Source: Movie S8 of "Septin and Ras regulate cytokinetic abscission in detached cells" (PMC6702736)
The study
The authors use human BJ fibroblasts, BJ cells expressing SV40 large T antigen (BJ-LT), and BJ-LT cells also expressing an oncogenic HRas mutant (BJ-LT-Ras). They collect mitotic cells by shake-off, keep them in suspension or let them adhere to fibronectin, and ask how cell division depends on adhesion.

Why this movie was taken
In suspension the two halves of a dividing cell stay close together, so it is hard to see whether a narrow bridge still joins them. Here a BJ-LT-Ras cell collected in mitosis was kept in suspension for 3 h, then re-plated on a fibronectin-coated surface and filmed. A companion movie shows a cell seeded on fibronectin directly. Single panel, transmitted light (phase-contrast appearance), no fluorescent marker. The printed clock (h:min:s) runs from 0:00:00 to about 1:06:25 over 34 frames, about 2 min apart; whether zero is the moment of re-plating is not stated. Scale bar 20 µm.

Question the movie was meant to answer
How do the two halves of the cell behave after re-plating, and is there any visible connection between them?

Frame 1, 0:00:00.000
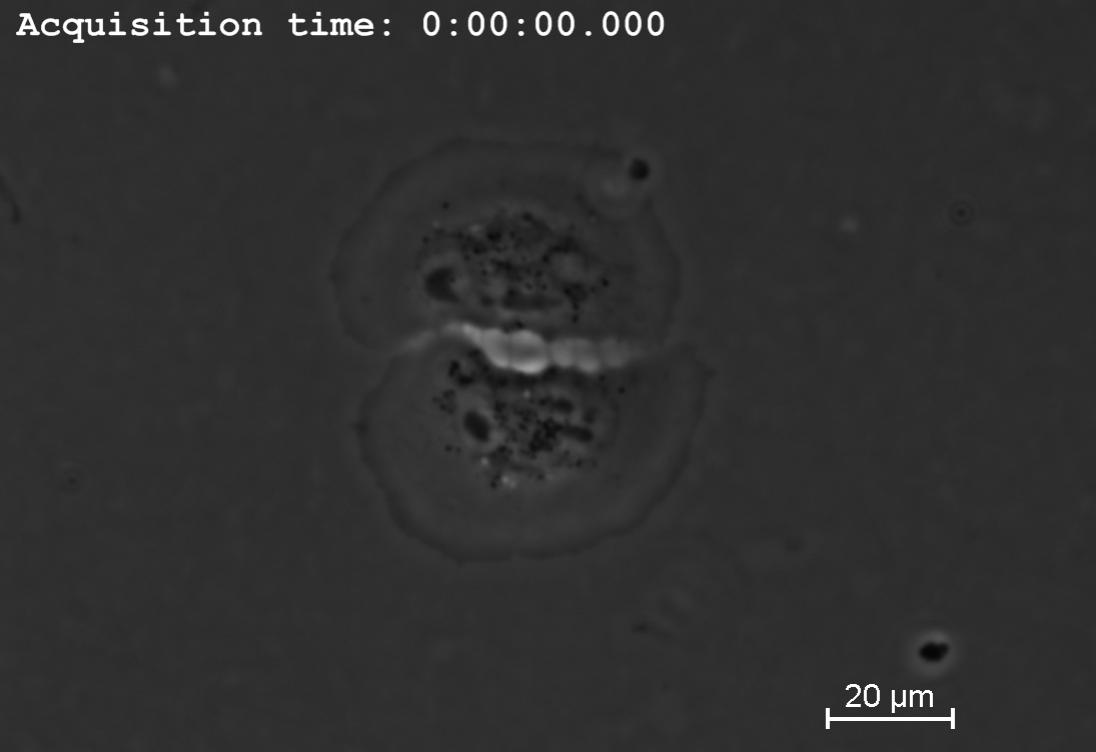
The two halves of one fibroblast have finished ingression far enough to behave as separate spreading units, and both have attached to fibronectin. Normally, an actomyosin ring pinches a dividing cell down to a thin, microtubule-filled intercellular bridge with a midbody at its centre, and ESCRT-III then cuts it (abscission). In many adherent cells, daughters crawling apart on integrin-based adhesions help stretch this bridge. Suspension removes that traction, so this Ras-transformed cell spent 3 h with its halves held close. Re-plating restores traction and tests whether anything still ties them together.

Each half already has a broad, thin, organelle-poor lamella fanning away from its sister, with granules and vesicles gathered around the middle. Spreading was therefore well under way when the clock started. The dark oval bodies within paler areas are probably nucleoli in re-formed nuclei, which would place the cell past mitosis, though no DNA marker confirms this.

Along the shared border, the cells form a thick, phase-bright, lobed ridge, probably steep or blebbing margins pressed together where neither half can spread. No discrete bridge or midbody can be made out; the ridge could hide one, so whether abscission is complete remains open.

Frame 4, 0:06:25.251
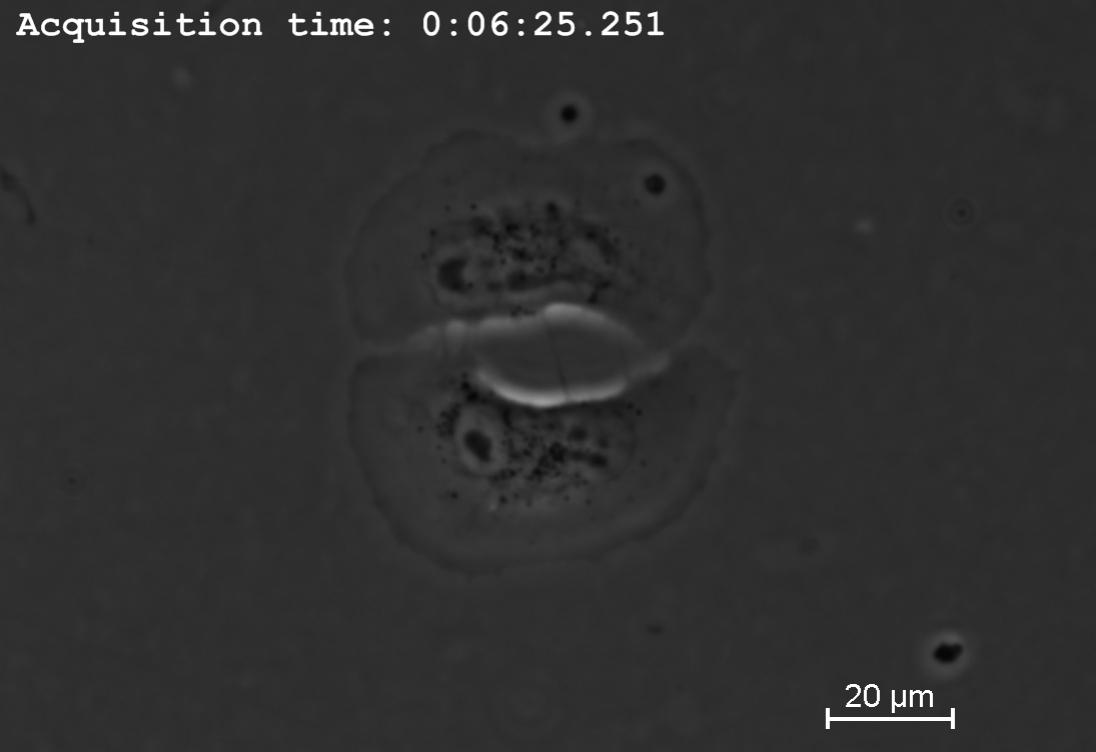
The two halves are pulling apart at their shared border, and thin strands still join them. The former ridge splits into two steep margins that bow away from each other, opening a lens of bare substrate about 14 µm across, while the halves still touch at both ends of it. The outer lamellae advance only about 1 µm, so the gap comes mostly from the inner margins and cell bodies drawing back, probably by actomyosin contraction against adhesions at the outer edges and flanks.

A thin, straight strand already spans the gap at 2:23, meeting a notch in the lower half's margin, and it lengthens as the gap widens. It could be the intercellular bridge, but no midbody swelling is visible, and a retraction fibre would look similar. Fainter ties also cross nearer both ends of the lens. A pair of daughters normally shares one division bridge, so at least some of these strands must be something else, probably retraction fibres left where the margins had stuck together. The margins have smoothed into arcs, so the earlier lobes were more likely scallops between pinned points than blebs.

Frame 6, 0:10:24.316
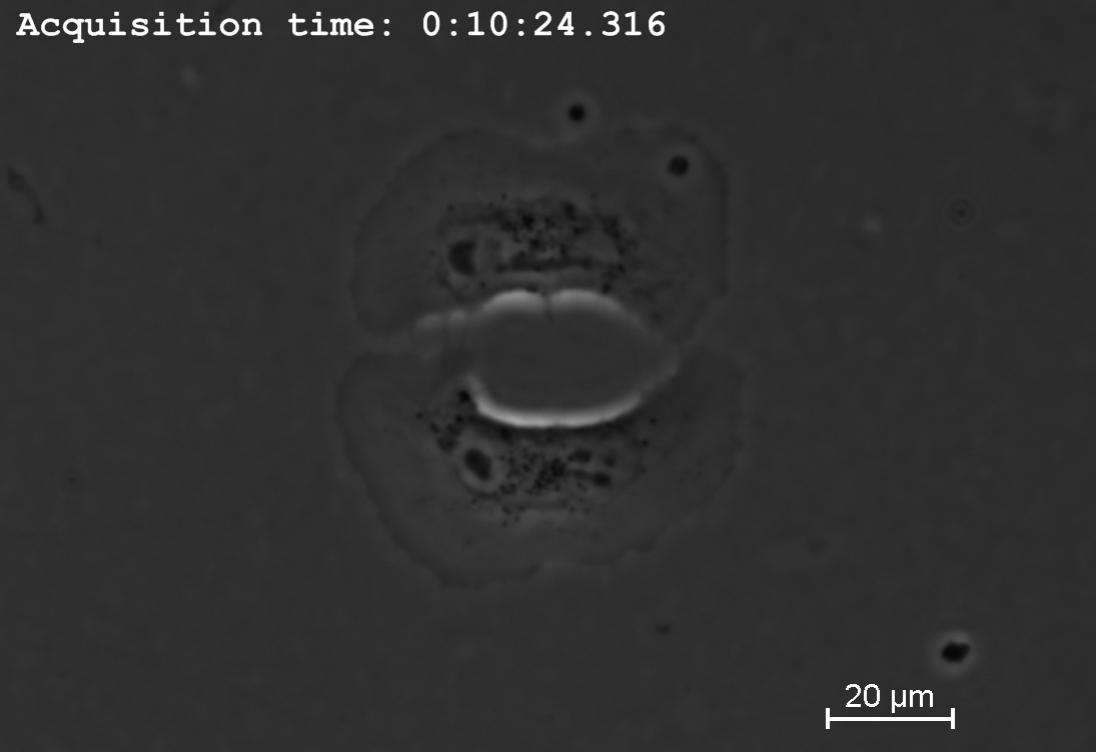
The strand between the two halves has apparently given way. It still spanned the gap at about 8:24, but by 10:24 only a short stub hangs from a notch in the upper half's inner margin, and the lower half's notch has smoothed out. This suggests the strand failed or let go nearer the lower half and recoiled within two minutes. Abscission, mechanical rupture and detachment of a retraction fibre all fit, and still no midbody is visible. Fine strands at one end of the gap, where the halves remain in contact, show that thin ties need not be the division bridge.

The gap widens from about 14 to 20 µm at a fairly steady pace, with no jump when the strand disappears, so it probably bore little of the load. The nuclear regions move apart by about 5 µm while the outer edges advance less, so each cell body is still being drawn toward its own lamella, probably by actomyosin pulling against fibronectin adhesions.

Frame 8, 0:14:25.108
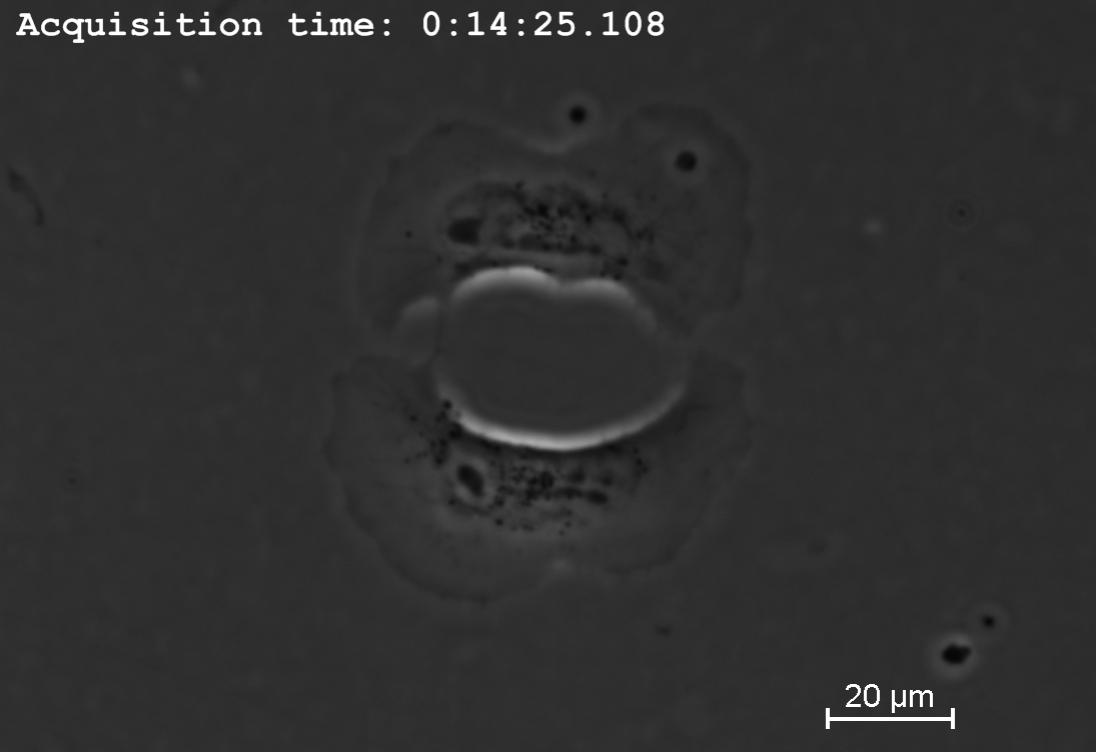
The halves keep drawing apart, and the remnant of the central strand is being taken back into the upper half. Its stub is still in the notch at 12:24 but gone by 14:25, leaving a broad dent. The strand has not re-formed, so the central tie seems permanently lost. On the flank of the gap where the nucleoli lie, two fine ties seen at 10:24 draw together and leave a single strand by 14:25. The halves may therefore still be tethered there, but strands that start as several and reduce to one behave more like retraction fibres than like a division bridge.

The gap opens steadily from about 20 to 27 µm and also lengthens as contact peels back at both ends. The nuclear regions separate by a further 5 µm, so each inner margin is probably acting as a contracting rear.

Each outer lamella now advances mainly as two lobes flanking a cleft. Protrusion has stalled at mid-edge, with slight retraction in the upper half, perhaps because adhesion or Rac-driven actin assembly is uneven there. The upper cleft also sits beside a particle stuck to the substrate, so a local obstacle is another possibility.

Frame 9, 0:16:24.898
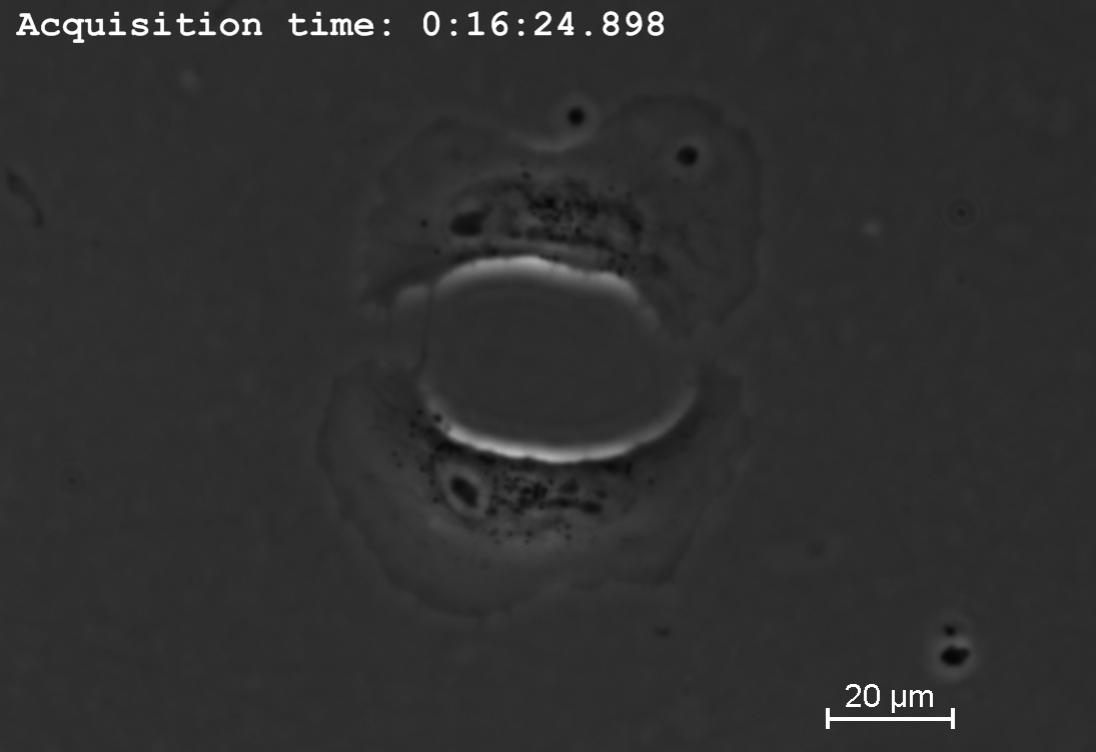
The halves are still crawling apart, and the flank tether has stretched without breaking. The fine strand is now clearer, running from the upper half's inner margin to the edge of the lower half, and has lengthened by roughly 2 µm to about 15 µm. It is thin and gently bent, with no midbody swelling. Its position away from the centre of the old border, where the first strand failed, slightly favours a retraction fibre, but a displaced division bridge cannot be excluded.

The gap widens from about 27 to 31 µm. The nucleolus-like bodies separate by another 3 µm, while the most advanced outer lobes each gain about 2 µm. Front advance and body movement are now roughly matched, so the halves probably move by coordinated protrusion and rear contraction.

The dent left by the central strand has largely flattened. The lower half's mid-edge cleft is shallower and moving outward, whereas the upper half's cleft remains stalled between advancing lobes.

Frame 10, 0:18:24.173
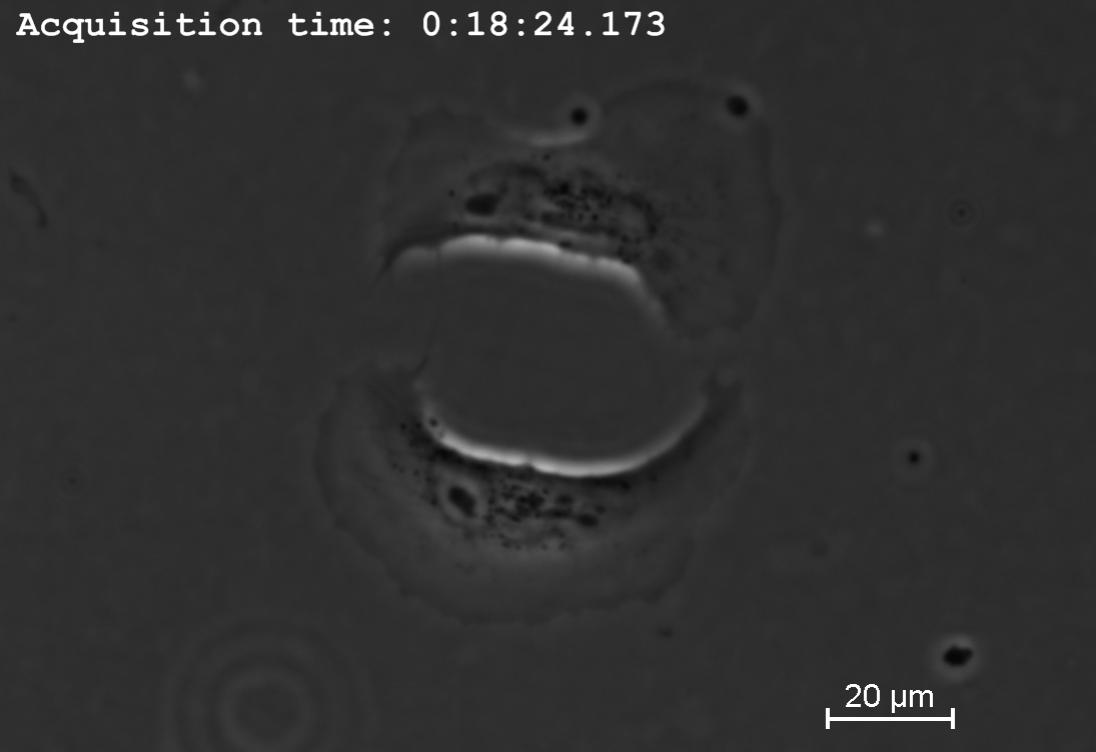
The upper half has let go along the tether flank, and the halves are separating faster. The corner of the upper half's lamella there has drawn back into a dark, pointed tip, probably because adhesions released and the cortex contracted. With its opposite side edge advancing about 3 µm and its nucleolus-like body shifting the same way, this half is beginning to veer. At the other flank the halves remain very close, perhaps touching.

The strand now spans about 20 µm, up from 15. It is faint mid-span but apparently unbroken, thickening where it meets the lower half. It neither stops the separation nor shows a midbody, so its identity stays open.

The gap widens from about 31 to 36 µm and the nucleolus-like bodies part by nearly 5 µm, against 3 µm in the previous interval. The lower half's cleft has filled, giving one continuous broad front; the upper half's persists. Small notches along both inner margins are probably points where adhesions briefly pin the retracting rear.

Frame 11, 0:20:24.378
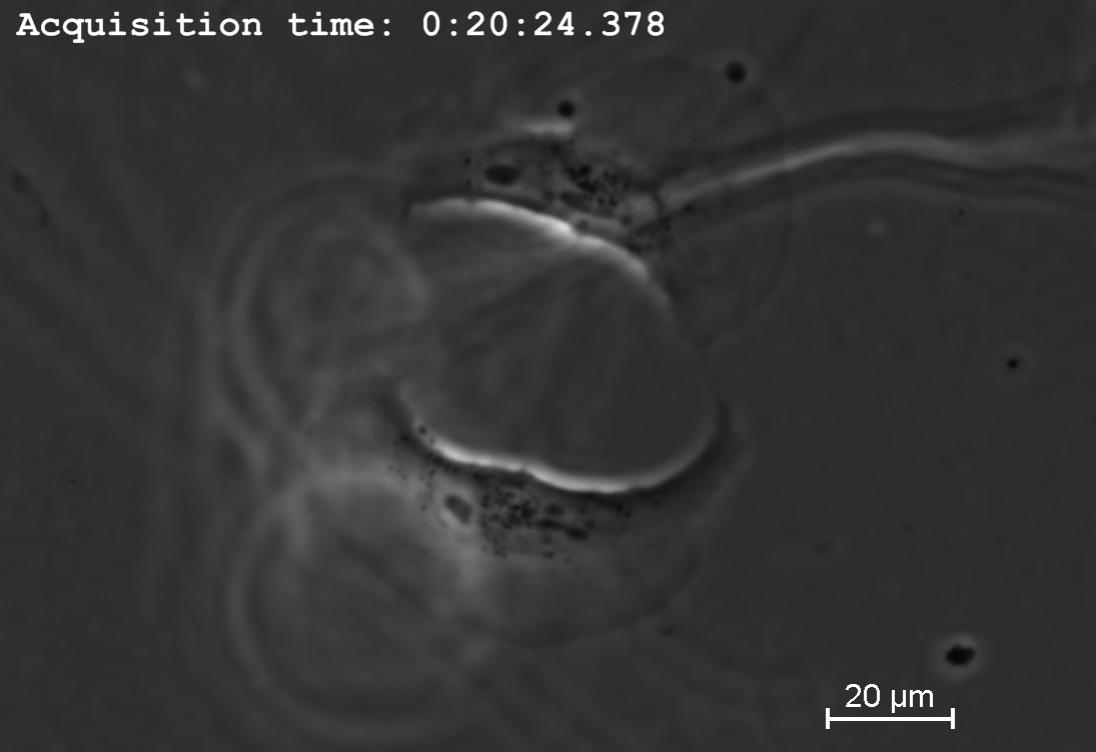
The halves continue to separate, with the upper one now doing most of the moving. Its nucleolus-like body shifts about 5 µm, away from its sister and toward its advancing side lamella, against only about 1.5 µm in the lower half. On the flank where adhesions had begun to release, the end of its inner margin pulls in by roughly 10 µm. Loss of grip there probably lets actomyosin contraction draw the body toward the better-anchored side, strengthening its veer. The lower half's margin retreats less while its outer front gains about 3 µm.

The gap widens from about 36 to 41 µm, and the pair opens like a hinge, but the hinge itself is starting to fail. At the opposite flank the lower half's corner has drawn into a dark taper, and a fine thread a few micrometres long links it to the upper half's lamella. This thread forms where a lamella corner is collapsing, far from the middle of the old border, so it is more likely a retraction fibre than the division bridge.

Out-of-focus material drifting over the first tether's flank hides the fine strand there; its disappearance cannot be read as breakage or abscission.

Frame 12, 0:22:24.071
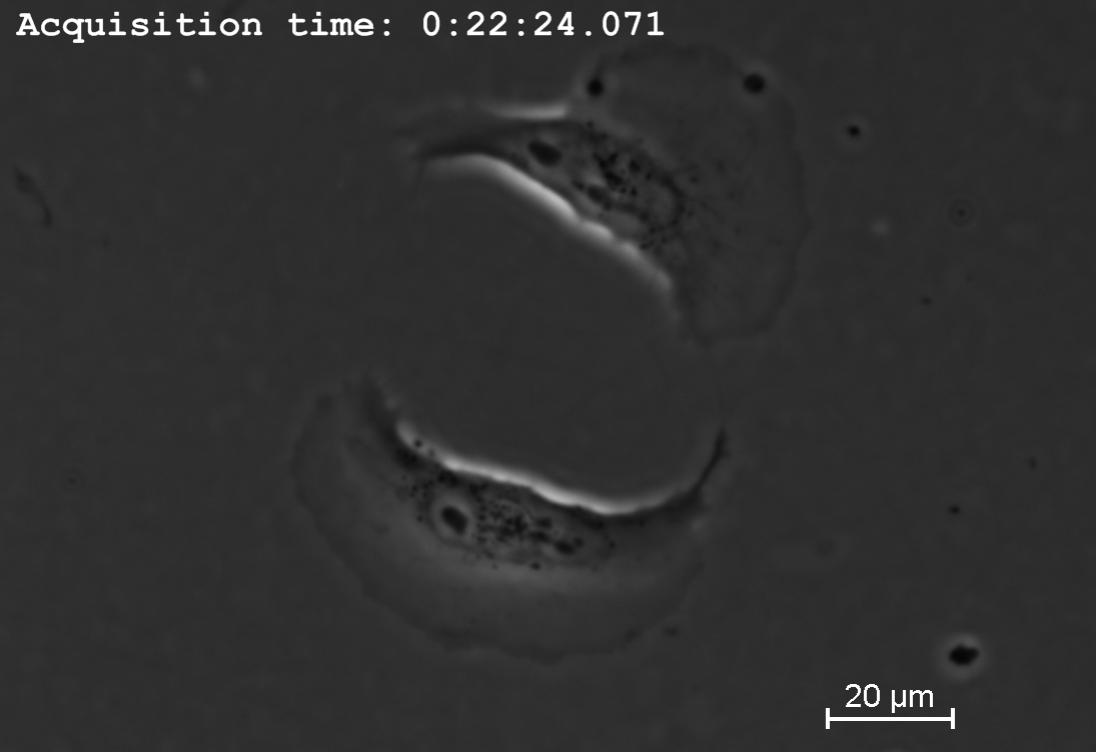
The two halves have lost their last close contact, but one very faint thread still seems to join them. On the flank opposite the first tether, the lower half's corner has collapsed into a thin, dark tail whose tip now lies about 12 µm from the upper half's lamella, and the thread can be followed across most of that space. The corner's cortex probably contracted while a few adhesions, and perhaps the thread, still held the tip. The thread shows no midbody swelling and was drawn out from a lamella corner, so a retraction fibre is likelier than a division bridge.

The drifting material has cleared from the other flank, and no strand crosses it. A stub about 5 µm long hangs from the upper half's pointed corner and may be the remnant of that tether, which probably broke or detached some time after 18:24. Abscission cannot be told from rupture of a retraction fibre.

The upper half moves most, its nucleolus-like body shifting about 6 µm against 2 µm in the lower half. It now tapers to a tail behind a side fan, whereas the lower half remains a broad crescent whose front gains 2–3 µm.

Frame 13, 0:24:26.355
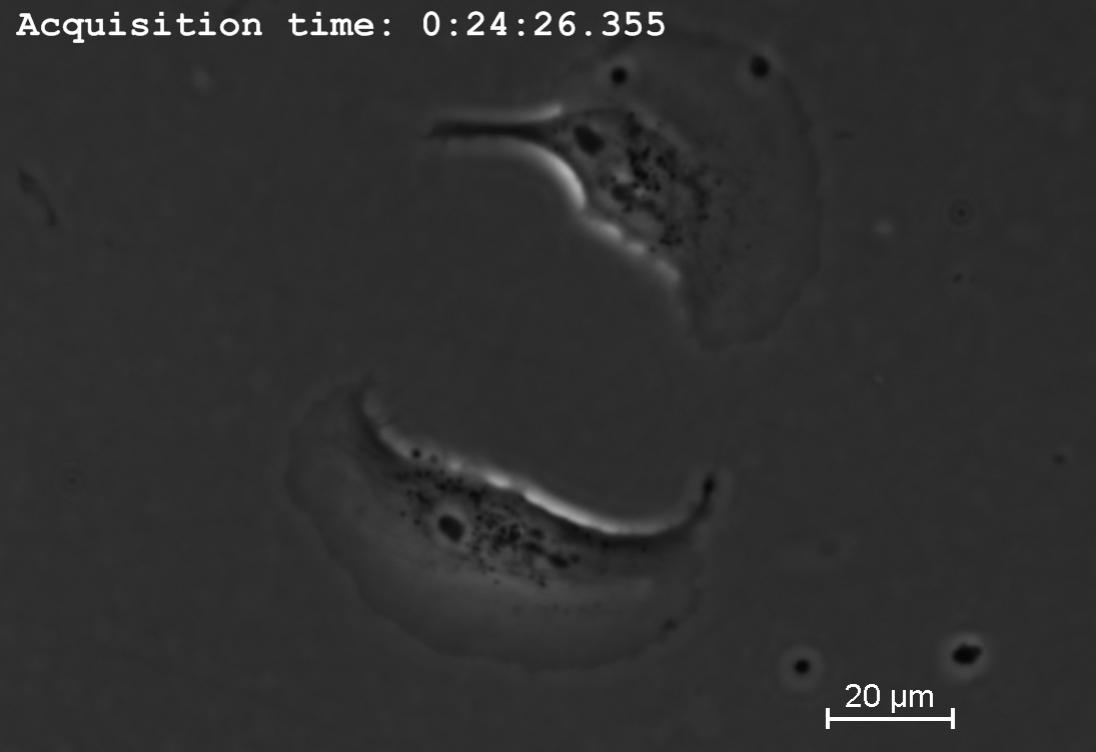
The two halves now behave as independently migrating cells, each dealing with its own trailing end. The upper one has narrowed its rear into a slender tail about 18 µm long. Its nucleolus-like body moves about 7 µm toward the side fan while the tail tip shifts only about 3 µm, so a few adhesions probably still hold the tip as actomyosin squeezes the cell body forward. Its inner margin collapses into a deep curve beside the tail but hardly moves elsewhere.

The lower half's tail does the opposite: its tip recoils about 7 µm and thickens into a small knob, as expected if the pinning adhesions failed and the tail shortened. The nearby inner margin retreats 3–4 µm, while the nucleolus-like body shifts under 2 µm and the outer front gains about 1 µm.

The faint thread that ran from this tail to the sister at 22:24 can no longer be traced, and nothing else crosses the gap. Its loss and the knob's recoil fall in the same two minutes, so the thread may have helped hold the tip, although adhesion failure alone would do the same. For the first time no tie between the sisters is visible.

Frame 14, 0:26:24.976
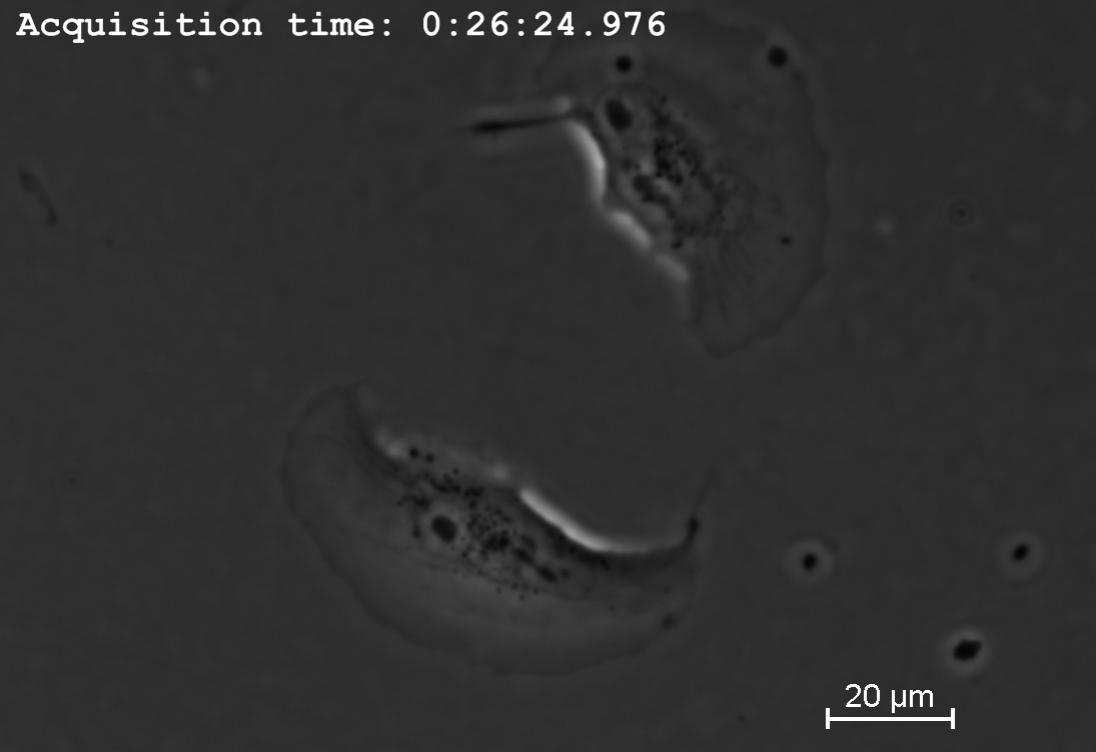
Both daughters are now letting their rears go, so adhesion release, not only cell-body contraction, is moving them. In the upper cell the tail tip advances about 6 µm, double the previous interval and level with the nucleolus-like body. The tail keeps nearly its full length but thins behind a dense tip, as expected if its adhesions yield a few at a time while actomyosin keeps pulling. Its side fan gains only about 1 µm.

The lower cell's tail tip recoils another 7 µm as a compact knob, and a faint fibre trails from it toward the tip's former position. This looks like a retraction fibre anchored to the substrate, though it lies on the side where a thread last reached the sister and could include a remnant of it.

The lower cell's inner margin divides its behaviour: the stretch near the knob retreats 2–3 µm, while beside the nucleus the bright rim fades and the edge flattens outward by 1–2 µm. Contractility has probably relaxed there, perhaps permitting protrusion. No strand joins the sisters.

